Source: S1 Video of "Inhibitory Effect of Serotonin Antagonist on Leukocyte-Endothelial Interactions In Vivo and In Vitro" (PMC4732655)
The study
The authors test how sarpogrelate hydrochloride, a drug acting on the serotonin 5-HT2A receptor, affects leukocyte-endothelial interactions, in mice on a high-fat high-fructose diet and in cultured human cells.

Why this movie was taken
It is the normal chow (NC) group of the in vivo experiment; two companion movies show the high-fat high-fructose diet with vehicle or with the drug. Male C57BL/6 mice, 7 weeks old at the start, were fed for 4 weeks, then anaesthetised and ventilated, and the femoral artery was filmed by intravital epifluorescence microscopy with a CCD camera. Leukocytes are labelled with rhodamine 6G (shown in greyscale, brighter means more fluorescence). The side of the vessel facing the objective is the part analysed. Single panel, 150 frames. The paper states recording at 5 frames per second; whether the file keeps that rate is not stated. No clock, scale bar or labels are visible in the first and last frames. In the paper, cells not moving for at least 3 s were counted as adherent, and cells crossing a line perpendicular to the vessel axis as rolling.

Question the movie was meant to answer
What, if any, interaction do labelled leukocytes have with the wall of the femoral artery in a mouse on normal chow?

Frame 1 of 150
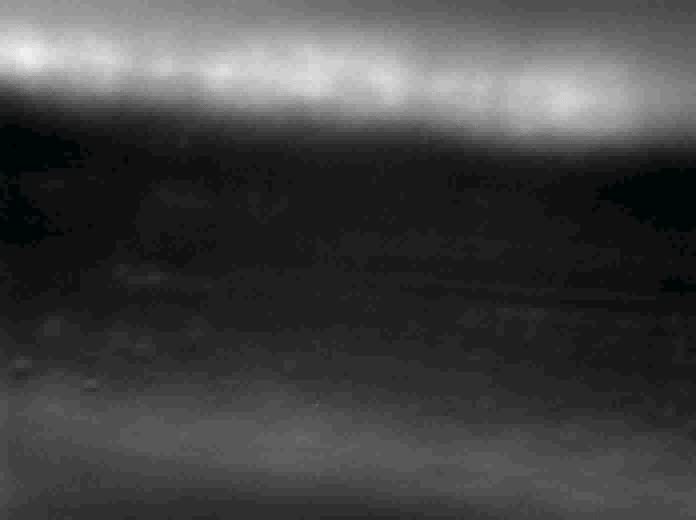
The femoral artery carries fast, pulsatile blood over an endothelium that, when quiescent, offers leukocytes few places to hold. In vessels generally, endothelial P- and E-selectin catch leukocytes and let them roll, then chemokine-activated integrins bind ICAM-1 and VCAM-1 and arrest them; arterial shear works against each step, so a healthy artery captures few cells. Activated platelets can help by displaying P-selectin and releasing serotonin, which acts on 5-HT2A receptors, the link sarpogrelate is meant to block. This chow-fed mouse sets the baseline for asking whether a high-fat high-fructose diet makes the wall sticky.

Rhodamine 6G accumulates in mitochondria, so it marks leukocytes and platelets but also other living cells, while red cells stay unlabelled. The artery is probably the broad dark band, flanked by brighter strips of stained wall or perivascular tissue; the blurred bright patches along one flank are more likely tissue out of focus than leukocytes. The wall facing the objective carries no bright, sharply rounded cells. A few faint specks lie toward the dimmer flank at one end, and they could be leukocytes, platelets or stained wall cells. One frame cannot separate adherent, rolling and free-flowing cells; whether the specks stay put for 3 s will.

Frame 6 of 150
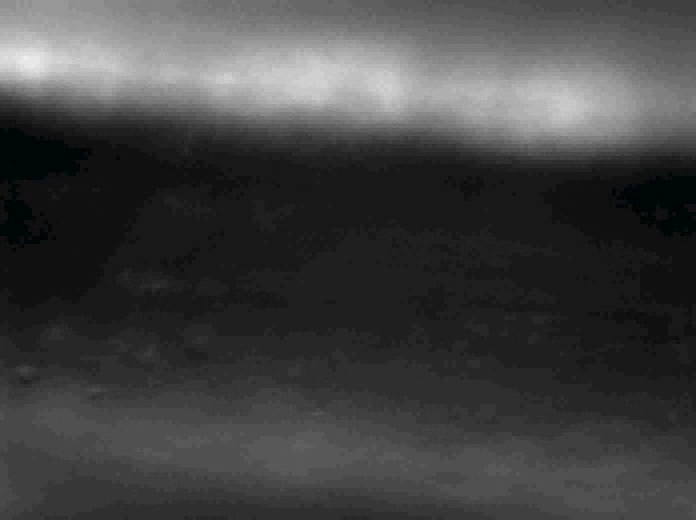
The wall facing the objective captures no new leukocyte over this interval, and none visibly rolls along it. The faint specks near the dimmer flank keep their spacing, and they shift sideways by the same small amount as the bright flanking tissue. The whole artery is therefore moving, probably with the ventilator or the pulse, and the specks are riding on the wall. A rolling cell would instead advance along the vessel axis relative to its neighbours. This weakens the idea that the specks are free-flowing cells, but they could still be firmly attached leukocytes or platelets, or stained wall cells. At 5 frames per second this covers only about 1 s, short of the 3 s adhesion criterion.

Leukocytes carried in the arterial stream would probably cross the field too fast to resolve, leaving at most faint streaks. The lack of visible cells in the lumen therefore says little about how many are circulating.

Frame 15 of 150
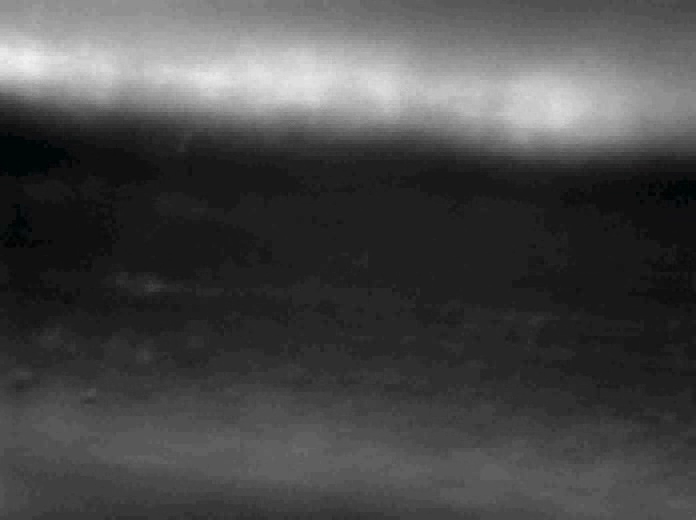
The femoral artery still shows no clear leukocyte capture or rolling. The faint specks keep their arrangement, apart from the small shared shift of vessel and tissue, but they do not change brightness together. The mid-wall pair and the speck beside the dimmer flank fade around frames 9 to 12 and recover by the current frame. The outermost speck stays sharp throughout, and a rounder one farther from the flank becomes clearest just when the others are dim. Staggered changes at fixed sites fit a curved wall moving in depth as well as sideways, so that different parts pass through focus in turn; dimming therefore need not mean that cells have detached. A faint point farther along the dimmer flank also brightens without advancing along the vessel, unlike a rolling cell.

A mouse heart usually beats several times per second, too fast for 5 frames per second to follow, so this slow drift could be pulse motion sampled sparsely, or ventilation. At that rate the specks have been followed for about 2.8 s, just short of the adhesion criterion. Even passing it would not show that they are leukocytes, because stained wall cells would also stay put.

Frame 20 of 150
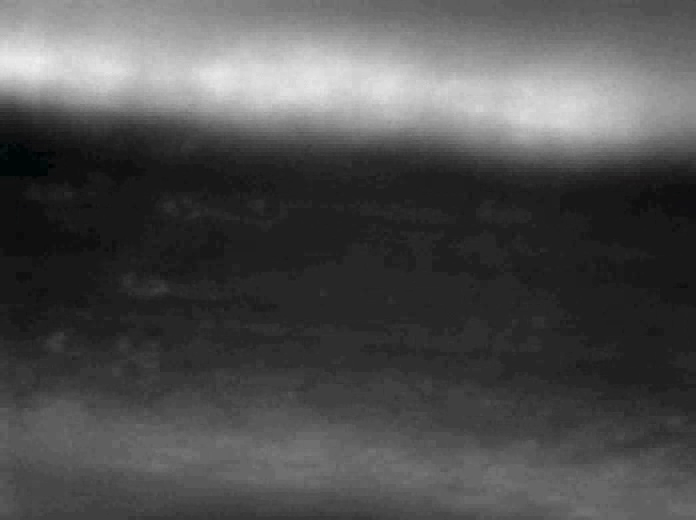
The artery wall shows no clear leukocyte capture or rolling; instead, a different part of it seems to come into focus. Small rhodamine-bright points sharpen nearer the brighter flank, but at least one patch was already faintly present there at the start, so this looks like wall moving through focus rather than cells landing. Over the same few frames the two outermost specks beside the dimmer flank, and a similar point farther along it, fade almost together without moving downstream, while the flank's own texture sharpens. A shared change of depth, probably from the pulse or ventilator, explains that better than several cells releasing at once, although release between frames would leave the same gap.

The mid-wall pair and the speck nearer the dimmer flank brighten at their sites. At 5 frames per second they have now spanned about 3.8 s, so they could meet the 3 s adhesion criterion; the outermost pair also lasted about that long before fading. Staying put in arterial shear fits either integrin-arrested leukocytes or stained wall cells; adherent platelets also remain possible. Faint streaks along the vessel axis could be flow-aligned wall structure or blurred passing cells, and are too weak to call.

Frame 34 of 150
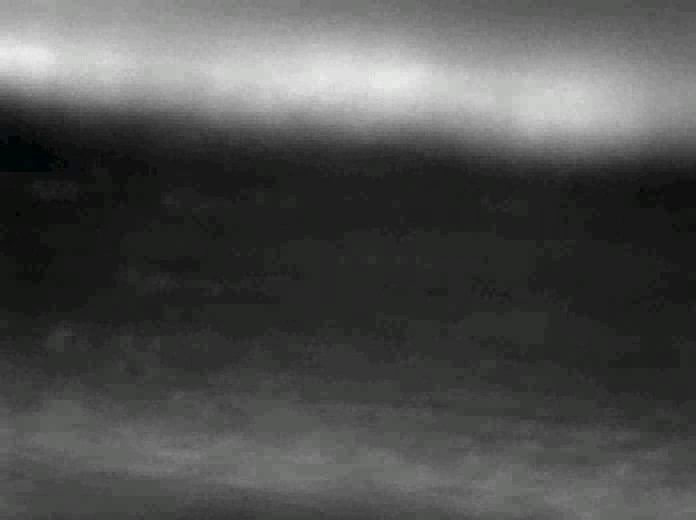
The endothelium facing the objective still shows no clear leukocyte capture or rolling, and its specks behave in two ways. The speck beside the dimmer flank stays visible throughout and only softens, so it remains firmly fixed. The mid-wall pair dims almost to background around frames 28 to 30, as the dimmer flank sharpens into fine points and axial streaks, and a faint patch is back at its site by the current frame. That return argues for loss of focus, because a detached cell would have been swept away by the arterial stream. The outermost pair, lost around frame 20, has not come back; it may still lie out of focus, but release cannot be excluded for it.

The flank's points hold their places while sharp and look much like the wall specks. They are probably rhodamine-loaded wall or perivascular cells, with mitochondria taking up the dye. That strengthens the stained-wall-cell explanation for the persistent specks, although firmly adherent leukocytes or platelets remain possible. Brief contacts during the defocused period could have been missed.

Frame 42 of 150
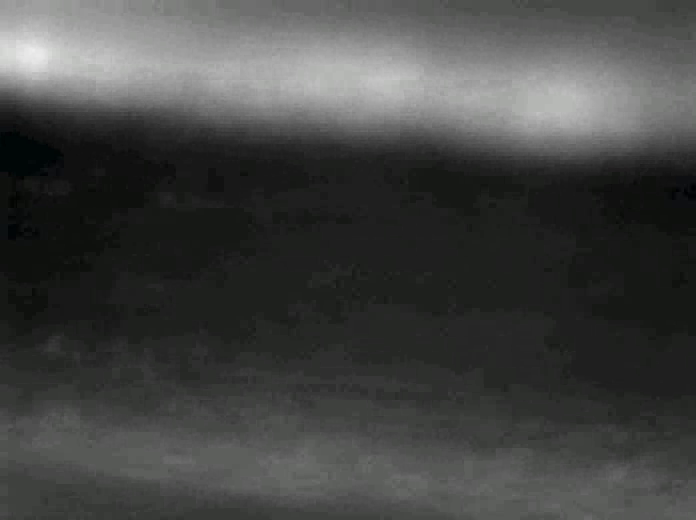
The endothelium facing the objective shows no clear leukocyte capture, rolling or release over this interval. The speck beside the dimmer flank and the small points nearer the brighter flank remain recognisable, wavering in sharpness and shifting by less than about their own width. A rolling cell would be expected to progress along the vessel as selectin bonds form and break, and none of these points does so clearly. The mid-wall pair becomes hard to see by the current frame, but the stained tissue on both flanks also dims, so this is weak evidence of detachment; a change in focus or illumination is more likely.

At 5 frames per second, about 8 s have now passed with the clearest points still near their original sites, though with gaps in visibility. That meets the time scale for adhesion without identifying leukocytes. Stained wall cells remain the likelier explanation, and so far the chow-fed artery looks largely non-adhesive.

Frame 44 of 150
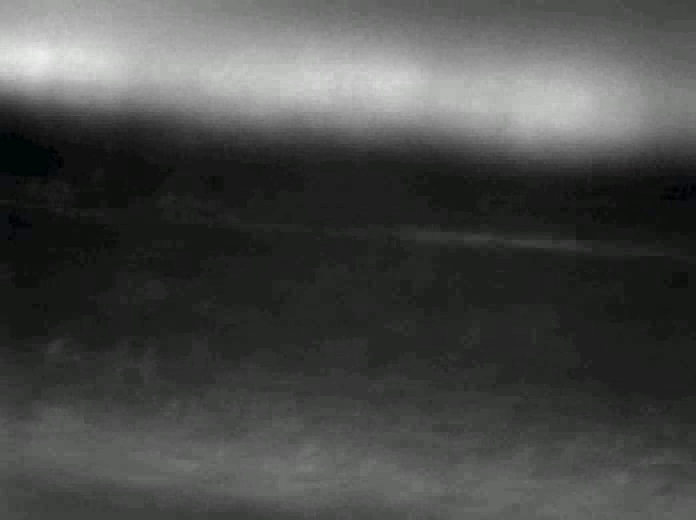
A rhodamine-bright cell, most likely a free-flowing leukocyte, appears to sweep through the artery without being captured. It leaves a thin streak parallel to the vessel axis that is absent one and two frames earlier and runs faintly across nearly the whole field. Covering that distance within one exposure, at most about 0.2 s at 5 frames per second, is far too fast for selectin-mediated rolling, in which repeated bond formation and breakage would hold a cell in view for several frames. A platelet clump or two cells in file could look similar, and the streak gives no direction.

The streak is brightest along one stretch, where the cell probably slowed with the pulse or passed closer to focus. Its narrowness suggests a path near the focal plane, though a single streak cannot show whether the cell came within reach of the endothelium. The clearest wall specks stay put beside it, a direct contrast between fixed features and flowing cells.

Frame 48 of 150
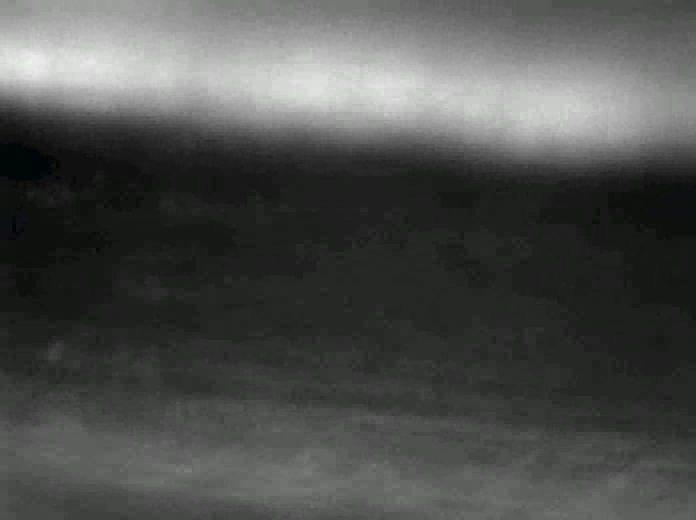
The streaking cell leaves the field without being caught: by the next frame its trace is gone along its whole path, and no bright rounded cell is left behind on the endothelium. At 5 frames per second the passage took less than about 0.4 s, as expected for a leukocyte carried by arterial flow with no lasting selectin or integrin bonds.

At the current frame a fainter axial line appears along the inner part of the dimmer flank, absent one frame earlier. The flank's own texture has not sharpened, so returning focus is a weak explanation; this could be another flowing cell or platelet, although the line is too faint to be sure. The speck beside the flank stays at its site and looks slightly more compact. The chow-fed artery still shows no clear rolling or new adhesion.

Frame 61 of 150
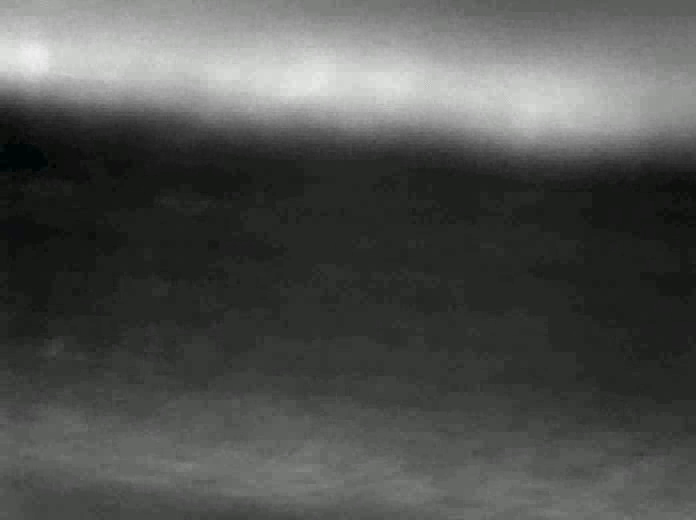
The chow-fed artery again shows no clear leukocyte capture or rolling, and no flow streak as clear as the one at frame 44. Faint, fine axial lines beside the dimmer flank, as at frames 55 and 59, are brief and could be passing cells, platelets or wall texture. The speck beside that flank keeps its place along the vessel while it dims slightly, and it shares the sideways shift of the brighter flanking tissue. It is therefore still riding on the wall. At 5 frames per second it has now been followed for about 12 s, dimming at times. A selectin-tethered cell would probably have rolled on by now, so this is either firm attachment or, more likely, a stained wall cell.

The clearest point nearer the brighter flank sharpens around frame 52 and then dims in place without disappearing or moving downstream, so it too is fixed. A faint patch near the mid-wall pair's old site at frame 48 weakens the idea that the pair had detached by frame 42.

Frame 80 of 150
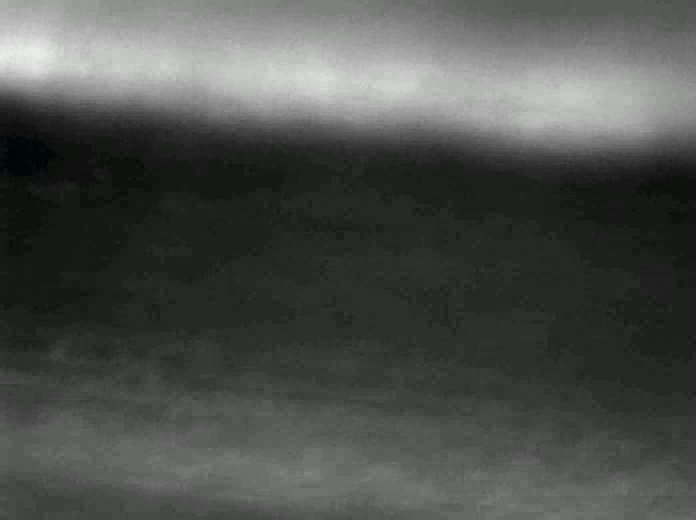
The chow-fed artery still shows no clear leukocyte capture or rolling, though several labelled cells may have passed in the stream. Thin lines parallel to the vessel axis appear beside the dimmer flank at frames 70 and 74, and another at the current frame, each at a slightly different site and absent one frame earlier. A fainter, broader streak crosses mid-vessel at frame 64. Such brief, shifting lines fit free-flowing leukocytes or platelets smeared within one exposure better than fixed wall structure, which should reappear at the same place. They are weaker than the streak at frame 44, so none is certain. None leaves a rounded cell behind on the endothelium.

The speck beside the dimmer flank holds its site, sharpening around frame 74 and softening by the current frame. Its neighbours reappear near their old positions at frame 64, which supports loss of focus over detachment. At 5 frames per second the speck has lasted nearly 16 s, so it is firmly fixed; a stained wall cell remains likelier than an arrested leukocyte.

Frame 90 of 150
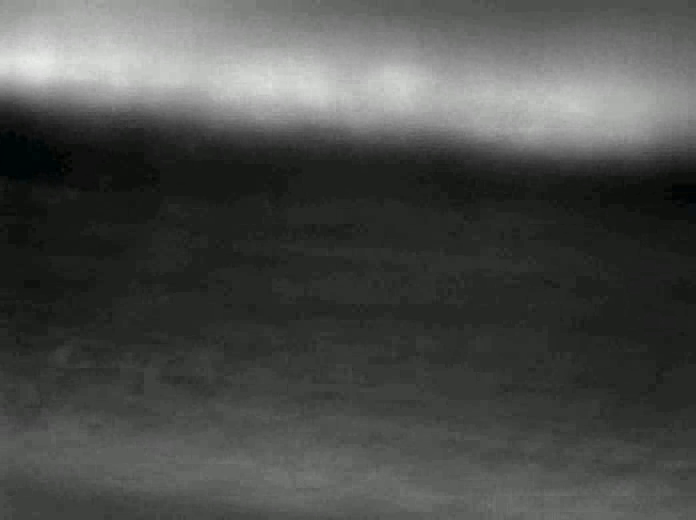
A second convincing free-flowing cell, most likely a leukocyte, passes without being captured. At frame 87 it draws a thin line parallel to the vessel axis along the inner part of the dimmer flank. The line is absent at frame 85 and gone by frame 88, with no rounded cell left behind. Crossing most of the field in one exposure, at most about 0.2 s at 5 frames per second, is far too fast for selectin-mediated rolling. The line stops sharply inside the field, probably where the exposure began or ended rather than where the cell arrested, so its direction remains unknown. It is brightest toward that end, where the cell was probably slower or nearer focus.

This path suggests that perfused lumen extends beneath the dimmer flank, although a neighbouring vessel is possible. It makes a flowing cell a likelier explanation for frame 74's line. The wall speck stays at its site, now for about 18 s with gaps.

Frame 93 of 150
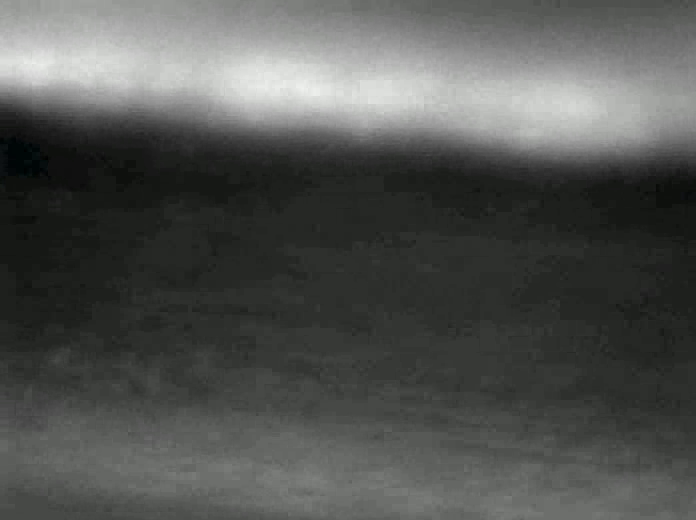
The chow-fed artery captures no leukocyte over these roughly 0.6 s (at 5 frames per second), and no cell convincingly rolls or streaks through. The speck beside the dimmer flank stays at its site. A smaller point next to it sharpens at frame 91 and blurs again by frame 92 without moving downstream, as expected of a feature fixed in a wall that is shifting slightly through focus. The patches in the brighter flank also change in relative brightness, probably because the same motion alters how the out-of-focus stained tissue is imaged; leukocytes gathering there would not redistribute so broadly and so quickly.

No bright rounded cell has appeared on the endothelium in the half-dozen frames since the streak at frame 87, so that passage still shows no sign of delayed arrest within view. The interval is too short to say more about how adhesive the wall is.

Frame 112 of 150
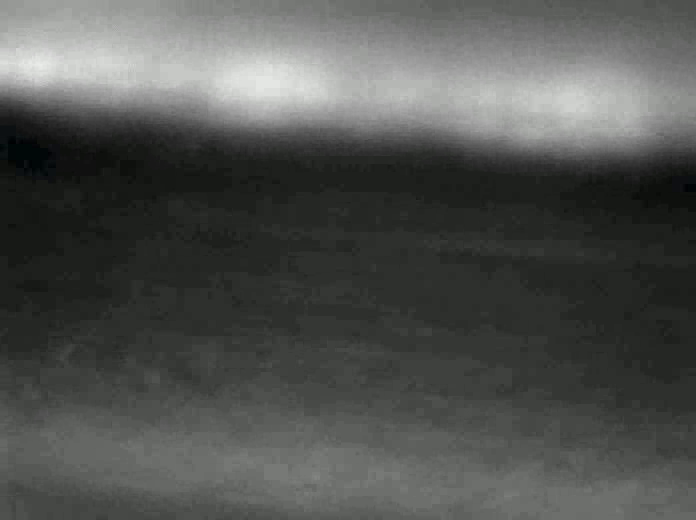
The chow-fed artery keeps carrying labelled cells past its wall without visibly catching any. At frame 95 a faint line runs across most of the field along the inner part of the dimmer flank, close to the course of frame 87's cell, with a fainter one in mid-vessel; both are absent at frames 94 and 96. At frame 99 a sharper line, absent at frame 98 and gone by frame 100, covers nearly half the field beside the dimmer flank. These are probably free-flowing leukocytes smeared within one exposure, with frame 99 the clearer case; a selectin-tethered roller would stay compact and advance over several frames. No rounded cell is left behind. Fainter axial streaks appear in mid-vessel at frame 106 and nearer the brighter flank at the current frame. If these are also cells, they are travelling at several positions across the artery's width, but flow-aligned wall structure coming into focus remains possible.

The speck beside the dimmer flank stays at its site, now for about 22 s at 5 frames per second, and looks slightly elongated. That shape fits a stained wall cell a little better than a rounded arrested leukocyte, though blur could also produce it.

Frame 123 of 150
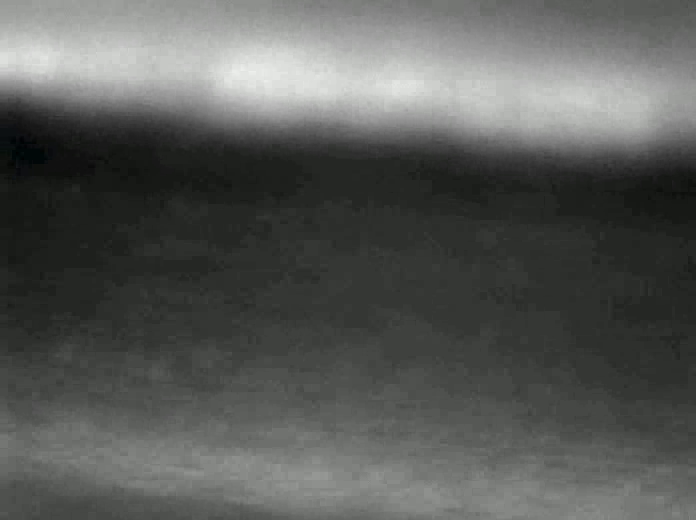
The chow-fed artery still catches no leukocyte, and no labelled cell clearly rolls. The faint axial streak near the brighter flank at frame 112 is gone by frame 114, although the wall speck beside the dimmer flank looks about equally sharp in both frames. A change of focus should probably have altered the speck too, so this slightly favours a free-flowing cell over flow-aligned wall structure; the streak remains too weak to be sure. A short, thin line beside the dimmer flank at frame 115 is gone one frame later and may be another passing cell or platelet. Neither leaves a rounded cell behind.

The speck and its neighbour keep their spacing as they soften around frame 117, clear a little by frames 119 to 121, and blur again as the dimmer flank sharpens into axial texture at the current frame. That is another cycle of wall moving through focus. The speck has now held its site for about 24 s at 5 frames per second. Its elongated shape persists at frame 114 but is less distinct afterwards, so shape adds little to the case for a stained wall cell.

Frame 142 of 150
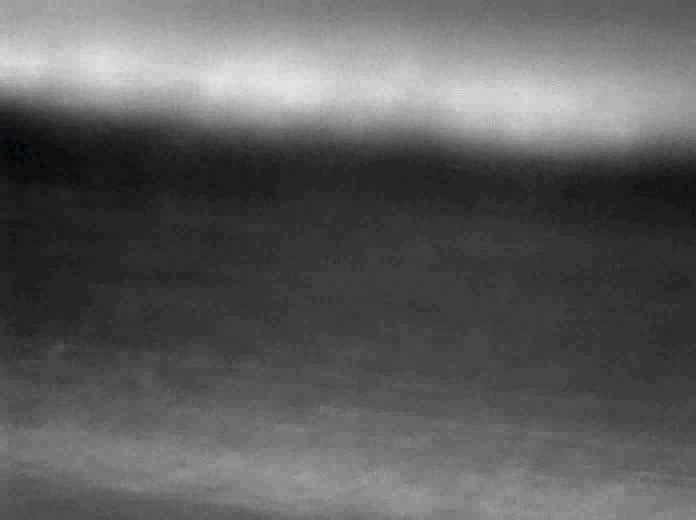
A third convincing free-flowing cell, most likely a leukocyte, passes the chow-fed artery's wall without being captured. At frame 140 it draws a thin, bright line parallel to the vessel axis within the dimmer flank, covering about two-fifths of the field and running out of view. The line is absent at frame 139 and gone by frame 141, when a fainter line appears closer to the lumen, probably a second cell. A broad, dim streak at frame 131 crosses mid-vessel and may be a cell deeper in the stream, well out of focus. Appearing for one exposure each, none behaves like a selectin-tethered roller, and none leaves a rounded cell behind. The line inside the dimmer flank supports the idea that perfused lumen extends beneath it, although a neighbouring vessel remains possible.

This interval lasts about 3.8 s at 5 frames per second, longer than the 3 s adhesion criterion. A leukocyte caught early by integrins should have persisted as a rounded point in several views, and none does, although a dim cell out of focus could be missed. The speck beside the dimmer flank weakens between about frames 125 and 134 and recovers at its old site, as a fixed wall feature would.

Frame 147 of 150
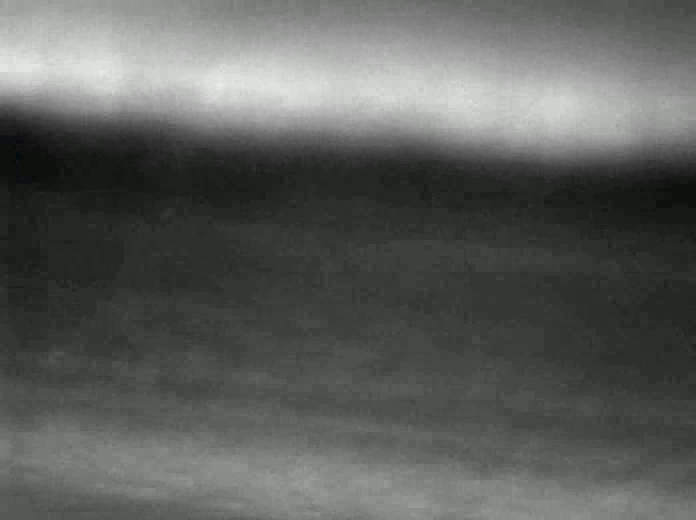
The chow-fed artery still captures no clear leukocyte, and none visibly rolls, over this roughly 1 s interval (at 5 frames per second). A small point nearer the brighter flank stands out at the current frame, but it lies at the site of a point followed there since early in the movie and still faintly detectable a few frames ago. It is therefore a fixed wall feature returning to focus, not a newly landed leukocyte or platelet.

The speck beside the dimmer flank stays near its usual site, about 29 s into the movie. Such long residence in arterial shear means firm attachment, but does not show that integrins are holding a leukocyte there. A faint axial line near it at frame 144 is gone one frame later, when a broader streak lies closer to the dimmer flank. Neither leaves a rounded cell; both could be free-flowing cells out of focus, or wall texture. Overall, the movie fits a largely non-adhesive endothelium, though defocus could hide brief or dim contacts.

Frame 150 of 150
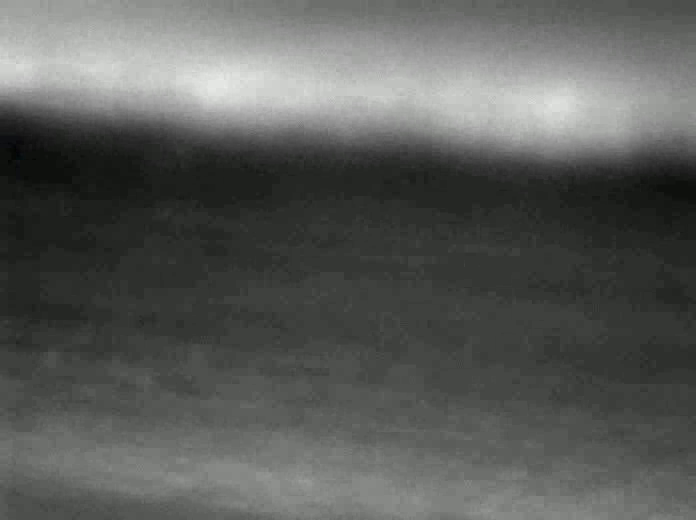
The chow-fed artery ends the movie with no clear leukocyte capture or rolling. The point near the brighter flank at frame 147 keeps its site to the last frame, varying only in sharpness. Because a point has been recognisable at that site for much of the movie, this gives no support to a newly arrested leukocyte. Beside the dimmer flank, the long-lived speck also keeps its site, and faint neighbours emerge as the flank's axial texture softens, repeating the earlier focus cycles.

At 5 frames per second, the movie covers about 30 s. The persistence of both features shows firm attachment, but probably of stained wall cells. The most convincing leukocyte candidates are the fast streaks at frames 44, 87 and 140, none of which left an arrested cell. That fits a quiescent endothelium offering few effective selectin or integrin bonds, but this movie measures neither, and defocus could hide dim contacts.

